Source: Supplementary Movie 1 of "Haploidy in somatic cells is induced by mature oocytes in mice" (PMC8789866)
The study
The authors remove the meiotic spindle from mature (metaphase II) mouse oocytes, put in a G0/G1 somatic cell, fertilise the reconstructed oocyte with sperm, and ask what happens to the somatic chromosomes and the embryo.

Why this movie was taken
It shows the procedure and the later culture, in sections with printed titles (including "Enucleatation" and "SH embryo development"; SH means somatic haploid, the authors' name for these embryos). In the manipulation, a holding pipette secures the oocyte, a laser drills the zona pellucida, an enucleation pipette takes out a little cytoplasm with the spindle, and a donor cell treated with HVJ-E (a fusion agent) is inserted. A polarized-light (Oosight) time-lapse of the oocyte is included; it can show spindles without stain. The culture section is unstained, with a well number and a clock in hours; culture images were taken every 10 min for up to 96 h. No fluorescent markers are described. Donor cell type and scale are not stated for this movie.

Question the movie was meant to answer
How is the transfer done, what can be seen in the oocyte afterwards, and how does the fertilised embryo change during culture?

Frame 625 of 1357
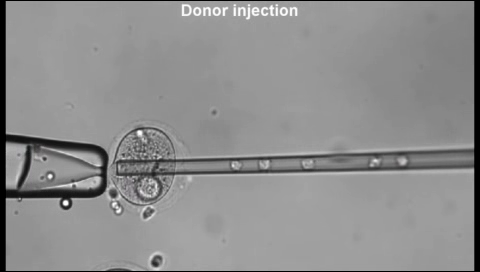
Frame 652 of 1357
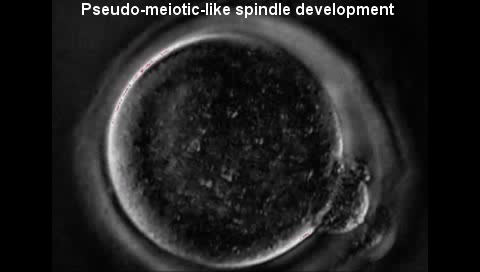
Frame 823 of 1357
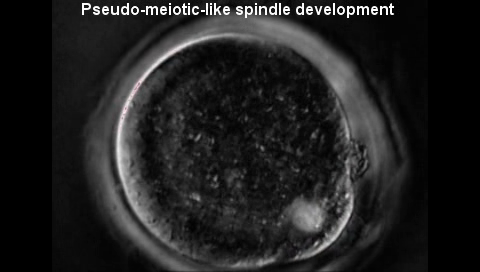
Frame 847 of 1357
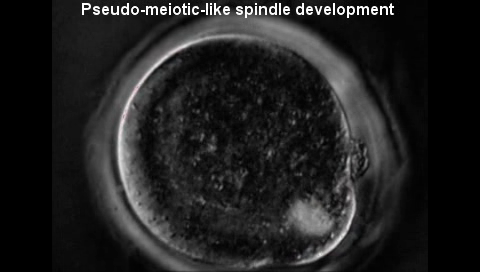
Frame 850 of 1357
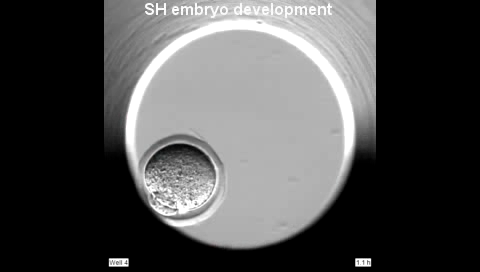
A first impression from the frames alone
The oocyte surface bulges broadly over the incoming chromatin while the new spindle forms, without any furrow. Seen: after the attached body merges (gone as a separate outline by 698), a faint birefringent patch appears near the same site by 775. It is clear by 814 and larger by 847. Over the same interval the adjacent cortex roughens, then rises into a smooth dome with a notch beside the crumpled remnant. The opposite cortex stays round. Established: in mouse eggs, chromatin signals through Ran to build an overlying actin cap, and this cap can protrude. Inference: unreplicated somatic chromosomes may send the same signal, polarizing the oocyte before activation and marking where the pseudo-polar body will leave. Relaxation of freshly fused donor membrane could also produce a dome, but would be expected to flatten with time, and this one grows.

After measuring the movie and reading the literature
Egg surface domes over newly forming somatic spindle
In the one filmed mouse egg whose own chromosomes had been replaced by a body cell, the surface rounded up after fusion and then slowly swelled into a smooth dome over the place where the new spindle was appearing; what drives the swelling was not tested.

The claim rests on one oocyte, and the tests its cause needs (a DNA-free fusion partner, imaged actin and DNA, blocked Ran or Arp2/3) cannot be run here. None of four comparable still oocytes in the paper shows an obvious dome.

A mouse egg keeps its meiotic spindle under a specialised patch of cortex that bulges when a polar body forms. The question is whether a transplanted somatic nucleus also reshapes the egg surface before any activating stimulus is described.

In the polarised-light section one oocyte fuses with a cumulus cell (donor). The attached body is absorbed by frame 670. The site rounds up and stays flat, 3.4 +/- 0.4 px above a circle fitted to the far side, from 688 to 730. It then rises steadily to 23.7 px, roughly 6 um of growth if the egg is 70 um wide. Six choices of reference give 22.6-25.1 px; onset falls between 742 and 775. The rise is confined to about 15-75 degrees; elsewhere on the traced cortex the change is about 2 px or less, the zona is fixed and the fitted radius hardly changes. This is neither swelling nor stage drift.

A birefringent patch appears under the same place from about frame 760 and grows about four times brighter. One of six control spots also crosses threshold, later. The patch moves outward modestly from 802; an apparent constant depth below the surface in my first analysis was partly a masking effect and is withdrawn. The cortical band over the site dims from about 760 and partly recovers, while the opposite band is stable. There is one dome, no cleft, no visible midzone.

The observation is confirmed for this oocyte, with corrected timing. Its cause is undetermined. Chromatin is the best candidate: sperm chromatin and DNA beads induce actin caps in mouse eggs independently of a spindle, and Ran drives Cdc42 and N-WASP there in metaphase II. Membrane relaxation is unlikely, because it came first. Outflow through a weakened or drilled side, or recovery from cytochalasin B, remains open, and the dome-free stills leave room for it.

The source paper uses this sequence for spindle timing; the passages, figures and supplements examined do not mention the dome. The later embryo was made separately by NT-ICSI, so no exit site can be inferred.

Overall: a real, measured event in one cell, best filed as a probable new case of a known response. Left as new is growth before described activation.

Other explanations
1. Mechanical outflow at a weakened cortex or towards the laser-drilled zona gap, or recovery from cytochalasin B (used in manipulation); about 23%. For: donor, hole and wound may share this side; debris and irregular zona lie outside the dome; absence of a dome in other spindle-bearing oocytes fits a local accident. Against: delayed onset close to the patch, constant radius. Needs a DNA-free control; not excluded.
2. Relaxation of donor membrane or scar; about 8%. For: overlapping site. Against: relaxation comes first (7.0 -> 3.4 px), then a plateau, then growth.
3. Premature activation, early anaphase or abortive polar body; about 10%. For: cones classically rise at activation. Against: broad compact patch, no midzone or cleft, caffeine used to prevent activation.
4. Rotation, focus or display scaling; about 4%. For: left region and remnant shift 1-3 px. Against: zona fixed, dome limited to 15-75 deg, two traces and six fits agree.

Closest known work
PMC2746308, nearest (passages opened): sperm chromatin or DNA beads in mouse MII eggs induce a cortical cap in about 1 h, before a spindle (3-4 h); caps protrude as cones at activation; uncoated beads do neither. Same: foreign chromatin reshapes nearby cortex. Left as new: growth of a dome with an unreplicated cumulus nucleus in an enucleated egg, during spindle assembly and without described activation, in one oocyte with cause untested.
PMC3179692 (passages opened): beads induce cap and spindle independently; cap protrudes at metaphase-anaphase.
PMC3690527 (passages opened): Ran-dependent Cdc42/N-WASP cap in MII oocytes; endogenous chromosomes.
PMC8448345 (passages opened): two protrusions with a central cleft after activation; here one dome, no cleft.
PMC10923512 (passages opened): same kind of transfer, Oosight spindles at 2 h; no bulge in matched passages.
PMC3813513 (keyword search only): no match.

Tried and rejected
First circle fit used a sector where the trace jumped into the zona before 796; replaced. A check printed contour statistics with wrong labels; only its patch and curvature values are used, contour values come from checks. Claim that the patch keeps a constant depth and follows the surface throughout: withdrawn, partly an effect of the depth mask. Dome before patch: not claimed, dome onset depends on the fit (742-775). Patch detection is not perfectly specific: one of six control ROIs crosses threshold late. Exit site of the pseudo-polar body: the culture section is a separately made NT-ICSI embryo, so it cannot be tested.

